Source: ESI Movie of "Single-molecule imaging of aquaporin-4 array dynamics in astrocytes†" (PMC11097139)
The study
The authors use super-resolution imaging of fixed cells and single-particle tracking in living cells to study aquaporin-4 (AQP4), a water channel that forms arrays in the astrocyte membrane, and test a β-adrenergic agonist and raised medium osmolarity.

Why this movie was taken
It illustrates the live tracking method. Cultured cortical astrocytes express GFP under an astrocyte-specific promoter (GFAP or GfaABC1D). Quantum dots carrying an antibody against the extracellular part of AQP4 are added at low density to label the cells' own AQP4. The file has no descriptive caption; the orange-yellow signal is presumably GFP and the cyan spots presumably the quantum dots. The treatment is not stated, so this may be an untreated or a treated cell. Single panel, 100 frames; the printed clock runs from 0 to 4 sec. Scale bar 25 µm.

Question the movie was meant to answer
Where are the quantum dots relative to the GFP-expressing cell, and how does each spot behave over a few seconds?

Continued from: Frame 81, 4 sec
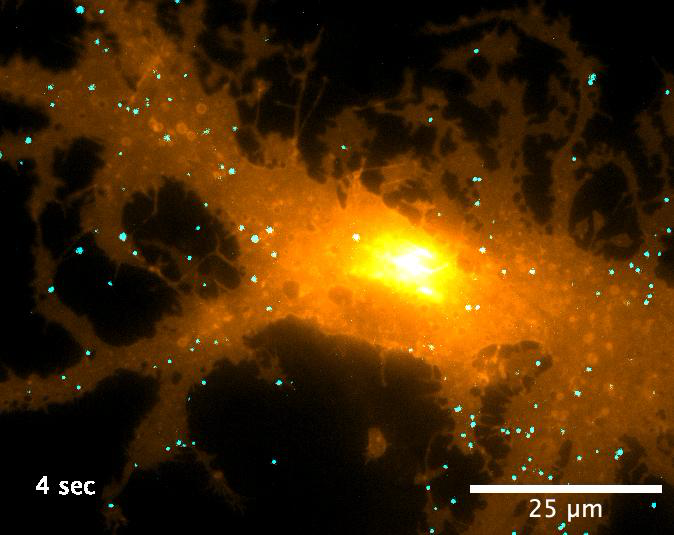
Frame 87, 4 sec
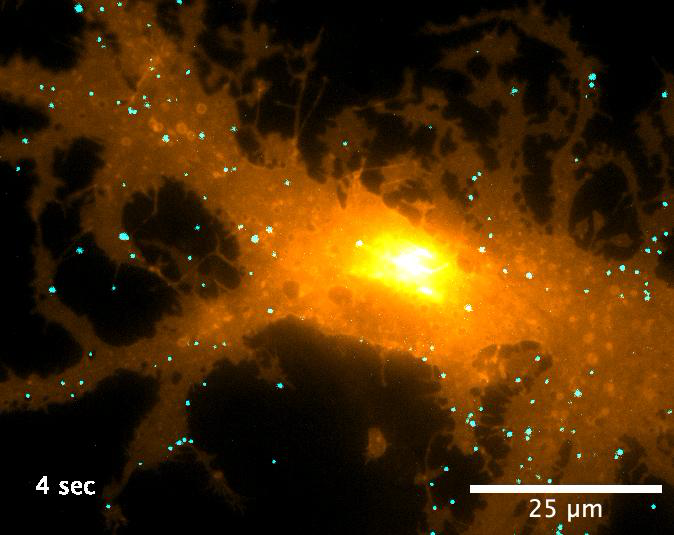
Labelled AQP4 keeps moving over about 0.3 second, with roughly two thirds of the followed labels shifting by more than a quarter of a micrometre while a held minority only blinks. On the process running outward below the gap, one channel moves about 1 µm over three frames and then pauses near its neighbour. A third dot later lights up between them, which could be mistaken for an array splitting if its earlier absence were ignored.

The dot in the gap, probably the earlier traveller, creeps about half a micrometre and stops. It fades out for one frame and returns at the same spot, favouring blinking over detachment.

The large dot on the lamella edge between the two gaps shrinks and then enlarges almost in place, consistent with several quantum dots fluctuating rather than an array growing. At the foot of the branching process, a bright clump again resolves into a row of four labels. Above it, a faint label at the membrane edge brightens with little movement. The isolated gap dot remains fixed.

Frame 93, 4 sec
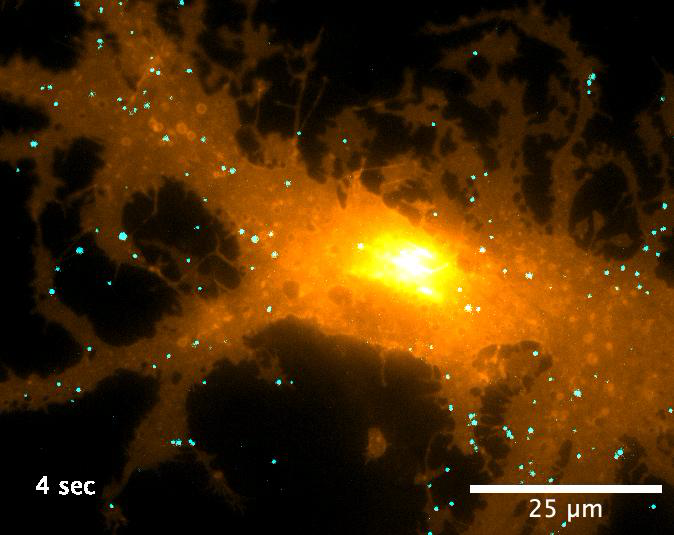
Labelled AQP4 at the foot of the branching process draws into a tighter row over about 0.3 second, because the outermost dot creeps nearly 1 µm toward its neighbours until they overlap. That patch therefore includes a slowly diffusing channel as well as nearly held ones, and the overlap does not show array fusion. Higher on the process, the label at the membrane edge dims over two frames and goes dark in place, so the signal loss involves no travel and is probably blinking.

The gap traveller, if still the same dot, fades to a trace, returns where it faded, then creeps about 1 µm in small steps. Another channel, at the outer edge of the far lamella, shifts about 1.2 µm.

Beside the gap, a label lights up on the fine strand and stays put, while one on the neighbouring thin process appears and then moves about 0.8 µm in the last frame. The isolated gap dot remains fixed.

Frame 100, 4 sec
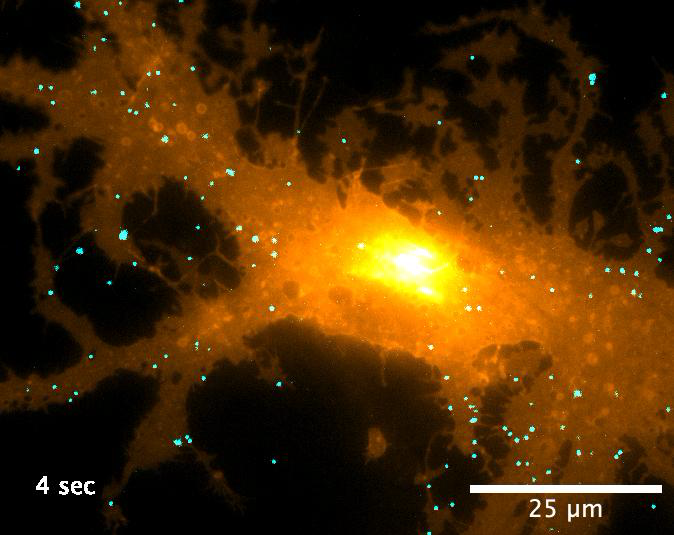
AQP4 ends the movie as it began, with a held minority and a diffusing majority of labels sampled over about 5 seconds. The repeated GFP image cannot show whether the cell itself changed. In this last interval, roughly 0.35 second, the bright label on the fine strand beside the gap nearly disappears for a few frames and returns in place, which favours blinking over endocytosis or detachment. The label at the edge of the branching process also lights up again and then goes dark, supporting the earlier blinking interpretation there. At the foot of that process, the row opens into four dots and closes again, so its changing appearance need not mean array splitting or fusion.

Diffusion continues: a faint label on the lamella bordering the branched gap brightens and creeps about 1.2 µm, the label already lit on the thin process stays within about 0.6 µm, and two dots among the lacy processes close from about 1.7 to 0.7 µm, if their identities are preserved. The isolated gap dot remains fixed, so substrate attachment is still possible. With treatment unknown, the movie cannot show whether mobility was altered.

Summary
AQP4 tetramers carry water passively along osmotic gradients and, from other work, assemble into arrays whose size and anchoring should influence their lateral movement; M1 moves more freely and M23 tends towards immobility [PMC7762321]. This movie samples that movement with sparse antibody-coated quantum dots over about 5 seconds, at 0.05 second per frame. The GFP image repeats unchanged, grain included, so it is probably one still that locates the cell but cannot show whether it moves. The held dots show no stage drift. About one in eight long-followed labels stays within about 0.2 µm, including ones on GFP-positive membrane beside the soma and at the edge of the branched gap. Most others wander, with a median apparent diffusion coefficient near 0.2 µm²/s and mean square displacement that grows almost in proportion to time, as for simple diffusion. In a GFP-free gap, the fastest-looking dot runs, pauses, reverses, stays confined around 2–3 sec and moves again near 4 sec, if it is one dot. This fits diffusion better than transport. Labels also fade and return in place at all stages, probably from quantum-dot blinking. No insertion, endocytosis, or array fusion or splitting is demonstrated.

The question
The movie answers this largely. Labels occur at about 4 per 100 µm² over GFP-positive lamellae and processes and at about 0.2 in the darkest gaps, which supports cell-associated labelling. The dots outside visible GFP could be held by GFP-negative cells, very thin membrane or substrate. Over seconds, dots are nearly fixed, or wander at a broad range of speeds, and many blink. The isolated gap dot keeps its position to about 0.03 µm throughout; the gap traveller does not. The frames cannot reveal array size, anchoring or any treatment effect, and crowding and blinking make identities over whole seconds uncertain.

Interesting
1. A label on the outlying branch beyond the lacy processes ends nearly 4 µm from where one began, but the track is not continuous: it goes dark for more than half a second around 3 sec, a label then appears about 2.7 µm away and steps back about 2 µm within three frames. Either it diffused while dark, or two labels are involved. Confidence in one directed track is low. Two-colour labelling or dots that blink less would test identity across dark gaps.

2. Few labels appear over the central soma, about 1 per 100 µm² against about 4 on lamellae, and the brightest core is too saturated to judge. AQP4 or antibody access could be lower there, but an out-of-focus upper surface or bright GFP could hide dots. Confidence is moderate for the pattern, low for its cause. Z-stacks of surface AQP4 with a membrane marker would help.

3. Held and mobile labels coexist on GFP-positive membrane, sometimes within 1 µm of each other. Held ones could mark large or dystrophin-anchored arrays, or clumped or stuck dots. Confidence is high for the contrast, low for anchoring. Tracking M1-only versus M23-only astrocytes, dystrophin-complex disruption and AQP4-knockout labelling controls would separate these.

